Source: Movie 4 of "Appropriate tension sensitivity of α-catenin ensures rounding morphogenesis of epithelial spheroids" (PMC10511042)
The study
The authors culture human colorectal cancer epithelial cells in suspension, in non-adherent microwells that set the starting shape of the cell mass, and test what α-catenin, a tension-sensitive component of the cadherin-catenin complex at adherens junctions, does in changes of shape of the mass.

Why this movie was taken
It tests whether shape change in this culture system depends on α-catenin. Dispersed cells were seeded in elongated rectangular V-bottomed microwells and filmed from above by phase contrast; there are no fluorescent markers. Three panels, labelled in the frames, each show three complete wells. Left: DLD-1, the parental line. Middle: R2/7, a DLD-1 subclone lacking α-catenin. Right: 1-906, R2/7 cells stably expressing full-length wild-type α-catenin (residues 1–906). The printed clock runs from 00:00 to 48:00 (hours:minutes) over 289 frames, so about 10 min per frame if evenly spaced. Scale bar 200 µm.

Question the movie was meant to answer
How does the shape of the cell mass in each well change over 48 h, and does this differ between cells with, without and with re-expressed α-catenin?

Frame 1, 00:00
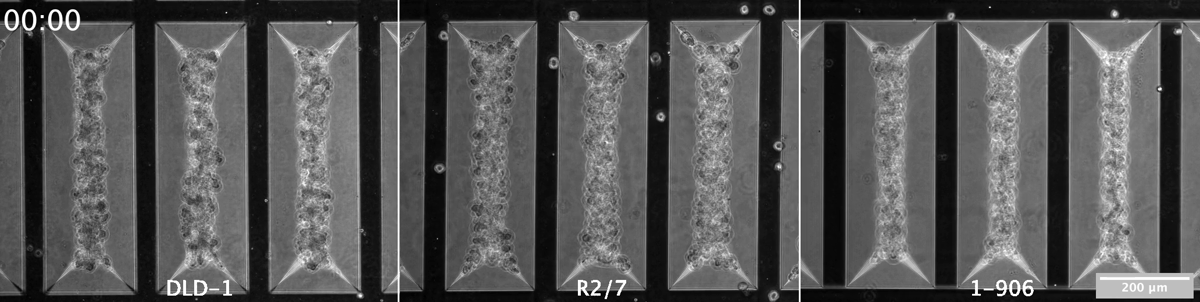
These human colorectal cancer cells have settled into V-bottomed troughs that they cannot grip, so any later change in the outline must come mainly from forces the cells exert on one another. In epithelia, E-cadherin binds neighbouring cells together, and β-catenin links its tail to α-catenin, which binds actin filaments. Other work shows that α-catenin partly unfolds under actomyosin pull, exposing a vinculin-binding site that strengthens the link. This coupling should let cells spread their contacts and transmit cortical tension through the whole mass. R2/7 cells lack it, and 1-906 cells test whether full-length α-catenin alone restores what R2/7 has lost.

At 00:00 the cells look gathered rather than integrated. Gravity and the trough have set the shape: all nine masses are narrow strips about 500 µm long, flaring into the well corners. In the R2/7 close-up, individual round cells bulge from a scalloped edge, each with its own phase halo, so contacts there have not flattened into a smooth, compacted surface. The parental and 1-906 strips also have granular, uneven margins. R2/7 strips begin somewhat wider, perhaps from heavier seeding or looser packing, so each mass is best compared with its own start. No effect of α-catenin on shape change can be judged yet.

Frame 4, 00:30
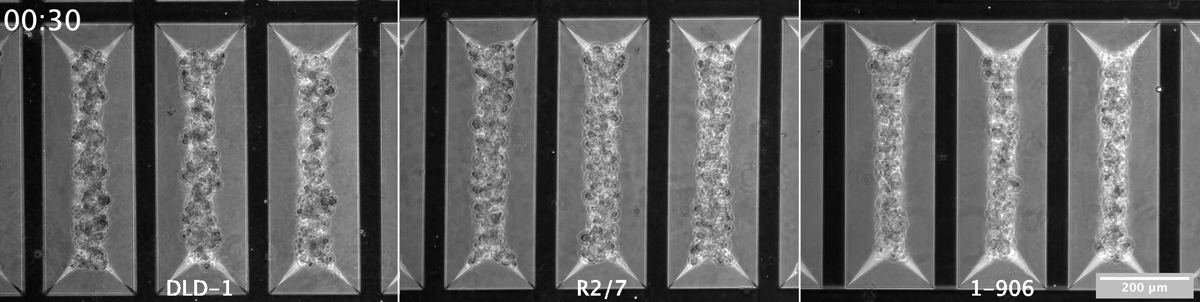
The cells are still settling and making their first contacts, and none of the three lines is yet changing shape as a mass. In the R2/7 close-up, cells lodged high in a corner groove slide down and join the end of the strip, mostly within the first 10 to 20 minutes. That needs only gravity and a wall the cells cannot grip, so it is not evidence of contraction.

Within the strips, neighbours shuffle into small clumps, which leaves the parental edges lumpier and is also visible, more weakly, in the other two lines. Probably cadherins are beginning to engage as cells jostle. R2/7 cells still have cadherin, so early clumping without α-catenin would not be surprising; what they should lack is the firm link to actin. All nine strips keep nearly their full length, and round cells still bulge from their margins. Tension has therefore not visibly been integrated across any mass, and half an hour does not separate the lines.

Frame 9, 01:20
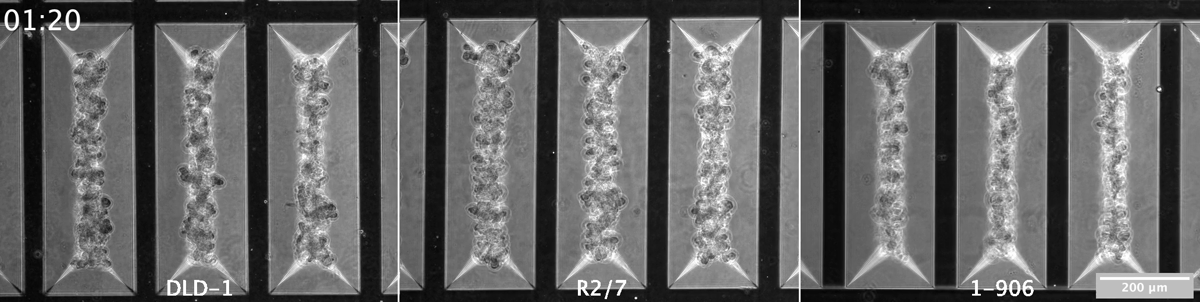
The cells are now sorting into local multicellular clumps, but no mass is yet pulling itself together end to end. In all three lines the fairly even strip of 00:30 becomes beaded by 01:20, with groups of several cells separated by notches and thinner stretches. The parental and 1-906 strips look more deeply notched, but this differs from well to well.

R2/7 cells clump too: in the close-up, a straight-sided strip gradually develops waists between bulging groups. This early, short-range gathering therefore does not need α-catenin. Probably cadherin without a firm actin link, or other adhesion molecules, is enough to hold jostling neighbours together. R2/7 cells at the margins and in one well's corners remain round and individually outlined, as expected of weakly compacted contacts.

All nine strips keep almost their full length, so clumping has redistributed cells locally without shortening the mass, and the lines remain unseparated on overall shape.

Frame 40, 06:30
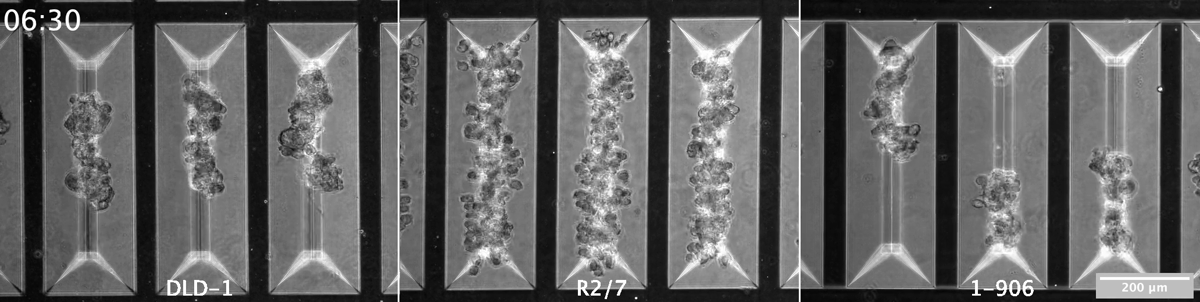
The lines now separate: masses with α-catenin pull themselves together along their length, while R2/7 masses do not. All nine are still near full length at 02:10. The 1-906 and DLD-1 strips then shorten fastest between 03:00 and 05:00, to roughly 250–350 µm, and reach about 175–280 µm by 06:30, leaving bare groove behind. Shortening is jerky: one 1-906 end withdraws about 100 µm between 03:00 and 04:00 as its clump swings up the trough wall, slips partly back by 05:00, then withdraws further; one DLD-1 end moves about 90 µm between 04:00 and 04:30 as the strip folds into pleats. Such buckling fits a strip pulled from within. Withdrawal is often one-sided, perhaps because the other end is lodged in a corner. The middle 1-906 mass leaves a small clump behind, so cohesion was incomplete there.

R2/7 strips still span their wells, and rounded cells and small clusters protrude along their edges. Local clumping thus persists without becoming shortening of the whole mass. Rescue in 1-906 points to α-catenin itself, although R2/7 strips began wider. Probably α-catenin lets cortical actomyosin pull across many contacts; adhesion-driven compaction could contribute, and phase contrast cannot separate them.

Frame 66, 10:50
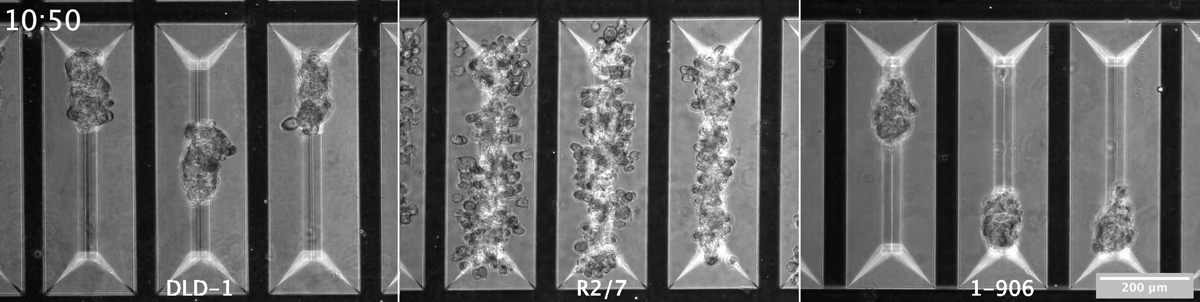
Masses with α-catenin now move from shortening to compaction, fusing their clumps into short, thick bodies. DLD-1 and 1-906 masses shrink from mostly 200–280 µm to about 145–190 µm long, much of it by 09:20. Their notches fill and individual cells become harder to outline, as expected if contacts broaden and cortical tension smooths the surface. The 1-906 masses become ovoid; DLD-1 stays lumpier. In one DLD-1 well, clumps joined only by a narrow bridge at 07:10 are drawn into a continuous column by 08:00, suggesting that the bridge transmits force. Whole masses also shift along the groove, so they are not firmly anchored and position says little about contraction.

R2/7 strips do the opposite: they still span their wells and spread sideways up the walls, the left one from about 115 to 145 µm mean width, fringed by round, separately outlined cells. Four more hours bring no end-to-end shortening, which weakens simple delay as an explanation. Without α-catenin, cells probably remain attached but cannot couple actomyosin tension across neighbours, though adhesion strength was not measured; cells dispersing outward may add to the widening.

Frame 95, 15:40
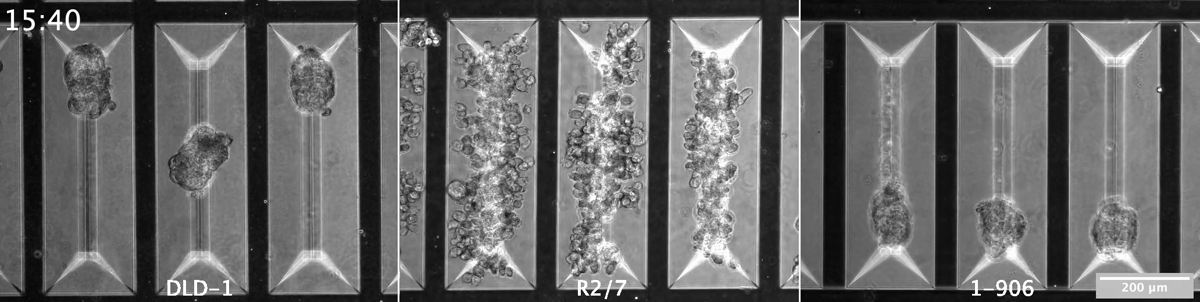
Masses with α-catenin are now rounding up more than shortening. DLD-1 and 1-906 bodies shrink along the groove from roughly 145–190 µm to about 120–160 µm. One 1-906 mass draws in its tapered tail by about 14:00, and one DLD-1 mass absorbs most of a protruding clump by 12:30. Smoother edges fit surface tension from cortical contraction and broad adhesion, now acting like that of a cohesive droplet, although a few lobes remain. The middle DLD-1 mass turns oblique to its groove, so part of its apparent shortening is rotation.

One 1-906 mass also travels about 250 µm along its groove, fastest after 14:00, while staying compact and leaving small fragments or cells behind. Sliding and collective movement are both possible, so this is translocation, not contraction.

R2/7 cells remain active but unintegrated: the left and middle strips keep spreading toward the well walls, to a mean width of about 150 µm from roughly 90 µm at the start, yet all three strips still span their wells. In the middle well, a gap or very thin stretch lies near one end by 15:40, suggesting weak cohesion rather than transmitted tension.

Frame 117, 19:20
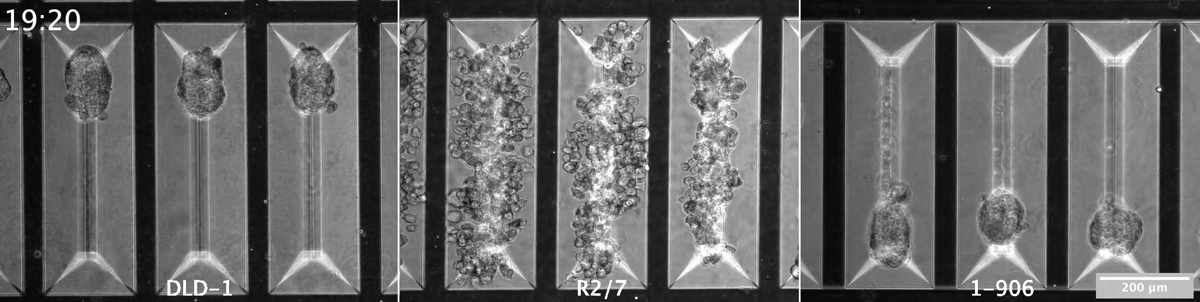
Masses with α-catenin are now relaxing toward compact, rounded shapes, with little left to shorten. The middle DLD-1 mass turns from oblique to aligned with its groove by 18:10 and draws a protruding lobe closer, but its long axis stays near 160 µm, so this is mostly rotation rather than contraction. Between 18:10 and 18:40 it then moves roughly 165 µm along the groove and stops at the well end, without changing size. More than 5 µm per minute is very fast for collective crawling, so passive sliding after a weak hold gave way seems more likely. The DLD-1 mass in the next well does not move, which argues against a jolt to the plate. A cohesive mass can thus travel as one unit. The middle 1-906 mass rounds up, but remodelling is incomplete: another 1-906 mass acquires a side clump at about 16:50 that remains a distinct lobe at 19:20.

R2/7 cells keep rearranging without compacting. Marginal clusters shift, partly refilling notches and piling outward in the middle well, yet cells stay round and all three strips still span their wells. Their motility therefore persists; what probably fails is coupling it, and contractile force, across neighbours.

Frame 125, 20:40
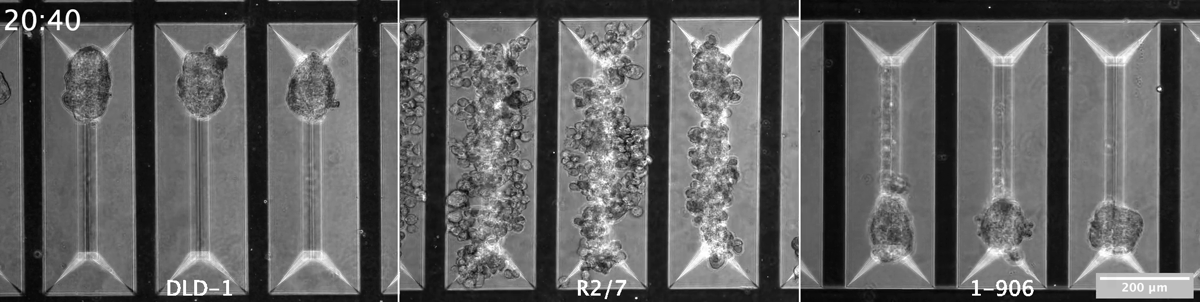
Masses with α-catenin have nearly stopped shortening, and what remains is slow smoothing plus movement of whole bodies. The DLD-1 masses barely change, keeping their ovoid outlines and small side clumps, which suggests that contraction is now balanced by the packed cells' resistance or that remodelling has become slow. The middle 1-906 mass shifts slightly toward its well end, mostly between 19:30 and 20:00, and its round outline becomes lobed. It may have rolled to expose clumps hidden underneath, so this need not mean lost cohesion. Its left neighbour still carries an unabsorbed clump, whereas the right-hand mass becomes blunter.

R2/7 cells keep exchanging neighbours. In the close-up, the right-hand strip draws into bulges separated by a deepening waist, while loose round cells stay piled against the wall in the middle well. All three strips still span their wells. Local gathering therefore continues without α-catenin, but probably pulls cells into nearby clumps rather than transmitting force along the strip.

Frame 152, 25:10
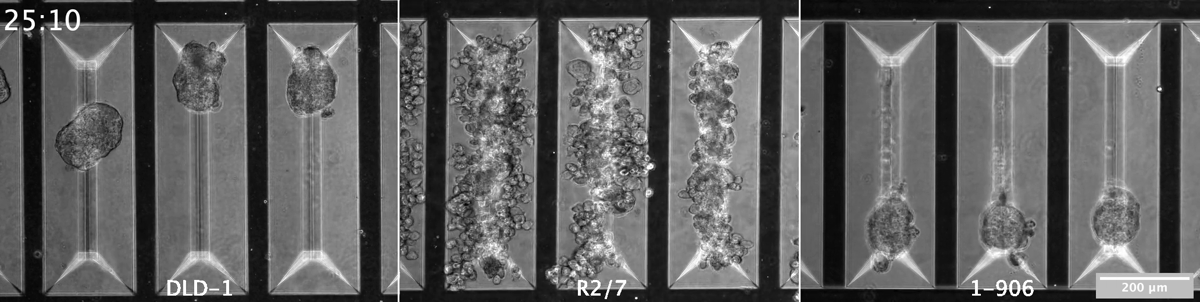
Masses with α-catenin are now settling into nearly spherical bodies, as a cohesive, tensed surface would favour. The 1-906 masses round up most: the right-hand one goes from blunt to a smooth ovoid, and the left one shortens after its side clump joins the body by about 22:10. Small lobes still cling to two of them, so full-length α-catenin restores compaction without making every cell integrate. In the left DLD-1 well, the mass tilts out of the well end at about 22:10, then travels roughly 100 µm along the groove by 25:10, becoming a broader, smooth-edged ovoid. This steady drift is slower than the earlier jump; rolling, sliding or collective crawling could drive it.

R2/7 strips still span their wells. Their waists are transient: the one noted at 20:40 largely fills by 22:10, and others form later, so it was not progressive necking. From about 23:00, round R2/7 cells also spill out of the left and middle wells onto the ridge beside them, which no mass with α-catenin does; poorly held marginal cells probably crowd up the walls and over. One marginal clump becomes smoother-edged, suggesting that some local compaction is possible without α-catenin, but it does not spread along the strip.

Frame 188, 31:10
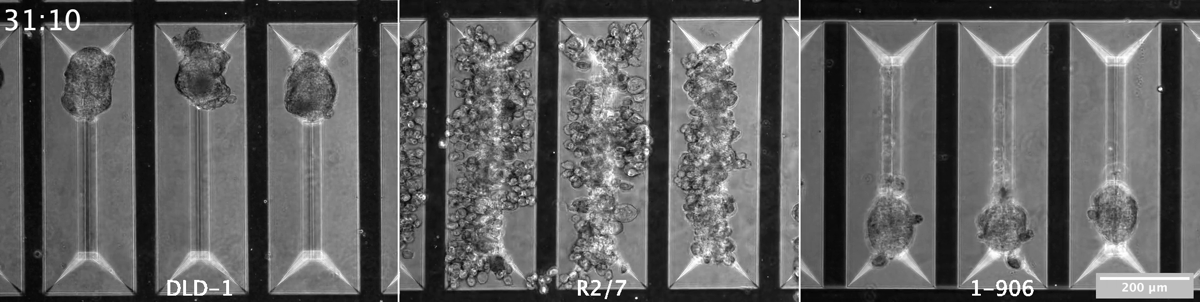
Masses with α-catenin have reached a near-steady compact state: most of what changes now is position, orientation and surface. The left DLD-1 mass drifts about 35 µm farther out until about 26:10, turns to align with the groove, then returns roughly 150 µm to its well end by 29:10 and stays there. This reversal argues against sustained directed migration; rolling, sliding or changing traction from surface cells remain possible. The middle DLD-1 mass becomes less regular: clumps protrude from its well-end face from about 26:00 and one flank is notched by 28:10, so even cells with α-catenin can leave a smooth surface after compaction. The 1-906 masses stay ovoid without further shortening, and small lobes persist on them. Those cells probably adhere to the body without mixing into it.

R2/7 strips still span their wells. In the close-up, the right-hand strip loses its waists and broadens as rounded cells and small clumps crowd its margins, so rearrangement spreads it sideways rather than drawing it in. Large, smooth-edged round bodies beside the middle strip could be swollen cells or small fluid-filled clusters. After 31 h, a mere delay looks increasingly unlikely.

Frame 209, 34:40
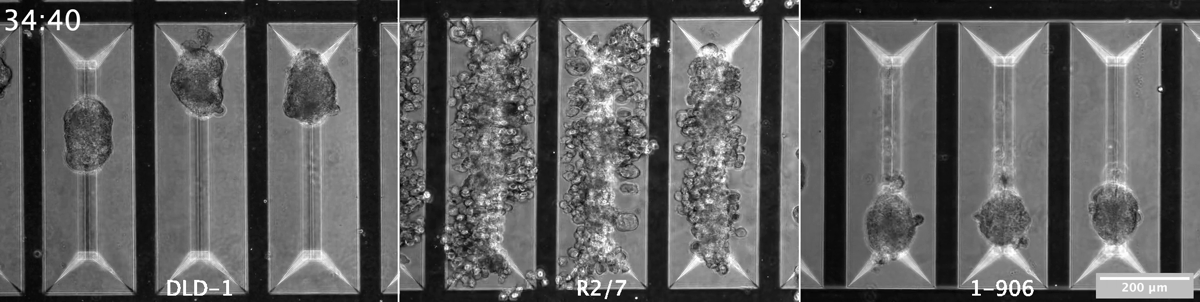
Masses with α-catenin hold their compact state while their position and surface details still change. The left DLD-1 mass leaves its well end again: it tilts and moves about 85 µm along the groove between 31:40 and 33:00, pauses, then advances less and realigns by 34:00. It keeps its size throughout, so this is transport of a cohesive body. Repeated excursions and returns probably reflect fluctuating surface traction, rolling or sliding.

Basal clumps disappear from the middle 1-906 mass by 31:40 and from the left one by 33:30, leaving rounder outlines. They may have been absorbed or rotated out of view, although small fragments left in the corner below the left mass suggest that part of its clump was shed. Other small lobes persist, and the middle DLD-1 mass keeps a marked side notch, so rounding is incomplete even with α-catenin.

R2/7 clusters still rearrange along margins, but all three strips span their wells. Rounded, separately outlined cells and the large smooth-edged bodies remain, so another 3.5 h of activity brings no whole-mass compaction.

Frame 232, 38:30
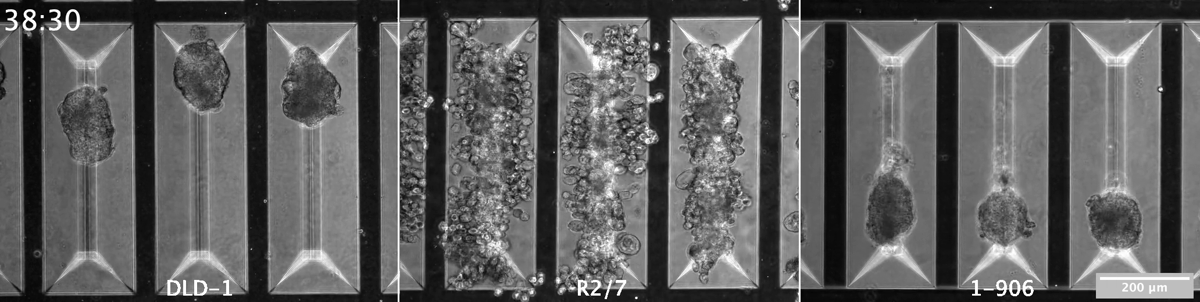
Masses with α-catenin stay compact but are still remodelling or turning. The left 1-906 mass loses its side lobe by 36:40 and lengthens by about 30 µm along the groove, ending as a tapered ovoid. Its right-hand neighbour does the reverse, becoming shorter and broader after about 36:40. Opposite changes without fragmentation suggest that these bodies are rotating or that absorbed cells are redistributing, rather than a renewed contraction or a loss of tension. The middle DLD-1 mass loses its side notch, mostly after 37:10, by filling it or turning it out of view. Loose cells still trail from 1-906 masses, so integration remains incomplete.

R2/7 cells reshuffle without compacting. The middle strip clears one corner as cells pile to the other side, while side notches in the right strip partly fill; all three strips still span their wells. A clear, smooth-edged body about 40 µm across emerges on the right strip's margin from 36:40, large enough to be a fluid-filled cluster, though a swollen cell is possible. A separate granular body beside the middle strip becomes a thin, empty-looking outline by 38:30, perhaps through cell death or collapse.

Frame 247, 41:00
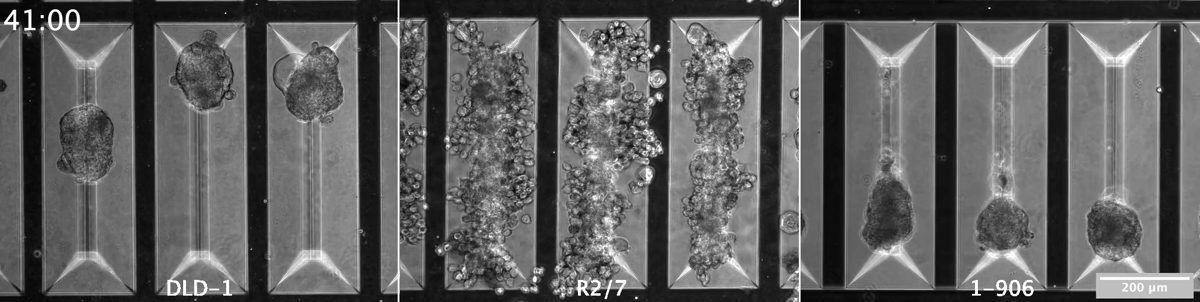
Masses with α-catenin keep their compact form, but one now develops what looks like a fluid-filled blister. On the right DLD-1 mass, a clear, thin-walled pocket is present by 39:20 and enlarges most obviously after 40:10, reaching roughly 50 by 85 µm by 41:00. Probably surface cells are pumping ions and water into a sealed space and stretching a thin cell layer; a protruding lobe turning into view is less likely, given its transparency. The left DLD-1 mass drifts about 45 µm farther along its groove as one body. The middle 1-906 mass loses most of its side lobe and the right one becomes smoother, while the left stays tapered with loose cells at its tip.

R2/7 strips still span their wells, and a dark cluster swings outward from the right strip's margin. Clear bodies here are short-lived: the one on the right strip shrinks within 10 min of 38:30, and another about 45 µm across beside the middle strip, which held a rounded inclusion, crumples by 39:40. Sudden deflation fits a leaking cavity or a bursting swollen cell. A third, about 40 µm across, persists at the right strip's end, so such bodies are not unique to cells with α-catenin.

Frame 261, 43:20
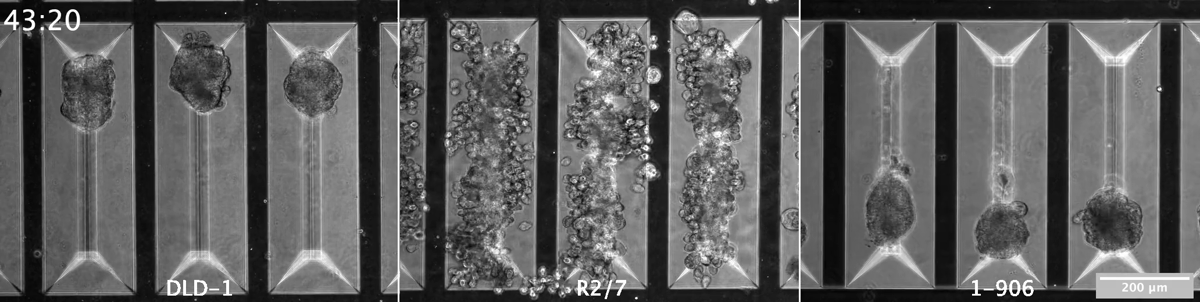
Masses with α-catenin keep their compact form, but the fluid-filled-looking blister does not last. On the right DLD-1 mass it shrinks from about 41:30 and collapses by 42:20, while a second, smaller clear pocket, present beside it by 41:50, persists on the same flank until about 43:00 and is nearly flat by 43:20. Probably each cavity leaked or was squeezed out by surface tension, although the body also turns slightly. A clear, rounded lobe about 30 µm across appears on the middle 1-906 mass by 43:20.

The left DLD-1 mass creeps about 35 µm away from its well end, then returns roughly 170 µm between 42:40 and 43:00, about 110 µm of it within 10 min, with little change in size. Slow drift followed by a jump suggests that surface cells hold it weakly until it slips; collective crawling would not easily explain this speed.

The left 1-906 mass loses some of its taper, while the right one acquires small marginal lobes, through rotation, remodelling or new protrusion of cells.

R2/7 cells pile into one corner in the left strip, and a waist deepens in the right strip, whose clear round body shifts outward past the strip's end. More round cells sit on the ridges between wells, yet all three strips still span them, so local gathering still does not become whole-mass shortening.

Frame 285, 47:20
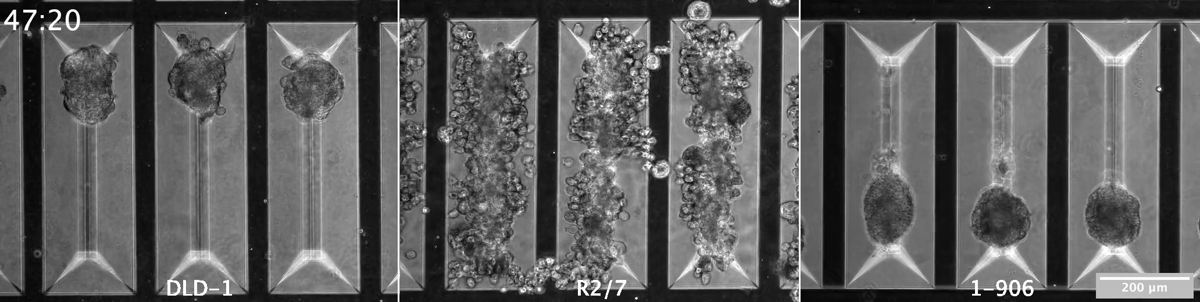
Masses with α-catenin stay compact and their surfaces become smoother, so their cells are still remodelling long after shortening ended. The right 1-906 mass loses its marginal lobes mainly between 44:40 and 45:20, ending as a smooth ovoid, as expected if surface cells flatten into a tensed outer layer. The middle one carries a clear, rounded side lobe until 44:00; by 44:40 a granular clump lies there, which darkens and then leaves the outline by 47:20. It may have been drawn in, or turned beneath the body. Rescue is not perfectly uniform: debris or loose cells still lie in the groove. The left DLD-1 mass makes another small excursion of about 30 µm and returns by 46:00, while small lobes remain on all three DLD-1 masses.

R2/7 cells keep jostling, but the right strip's waist now persists near mid-length, separating two bulging stretches, and dark, smooth-edged clusters about as wide as several cells stand out on its margin. Local compaction is therefore possible without α-catenin, but it gathers cells toward nearby clumps instead of drawing in the ends. Near 48 h all three strips still span their wells, making a simple delay very unlikely.

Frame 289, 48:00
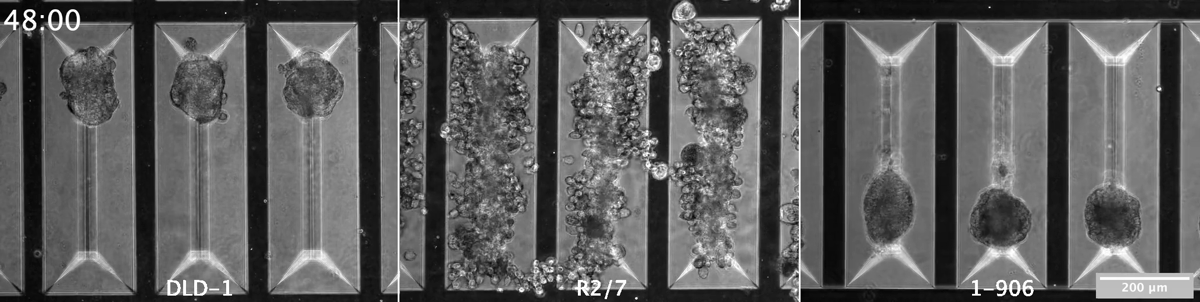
Masses with α-catenin end the 48 h compact, with only their surfaces still active. The middle DLD-1 mass turns or remodels: its small tail into the groove is drawn in, and two rounded clumps at its well-end face disappear from the outline by 47:40, absorbed or rotated beneath it. By 48:00 a small dark cluster stands apart from that face, so its surface cells are only loosely held, while a round cell persists on its flank. A smooth lobe on the right DLD-1 mass crumples into a small granular clump. The bodies of the left DLD-1 mass and all 1-906 masses barely change.

R2/7 cells still jostle locally and sit on the ridges between wells, but their strips span the wells. DLD-1 and 1-906 masses are roughly 135–175 µm long, from about 500 µm. Their outlines now cover about a quarter to two-fifths more area than at 15–20 h, so the compact masses have probably grown, by cell division or swelling, without loosening. Because full-length α-catenin restores shortening, its loss best explains the R2/7 failure, despite their wider starting strips. Probably the cadherin–actin link lets cortical tension act across many contacts; this movie cannot show tension directly, or whether α-catenin's force-sensitive unfolding is required.

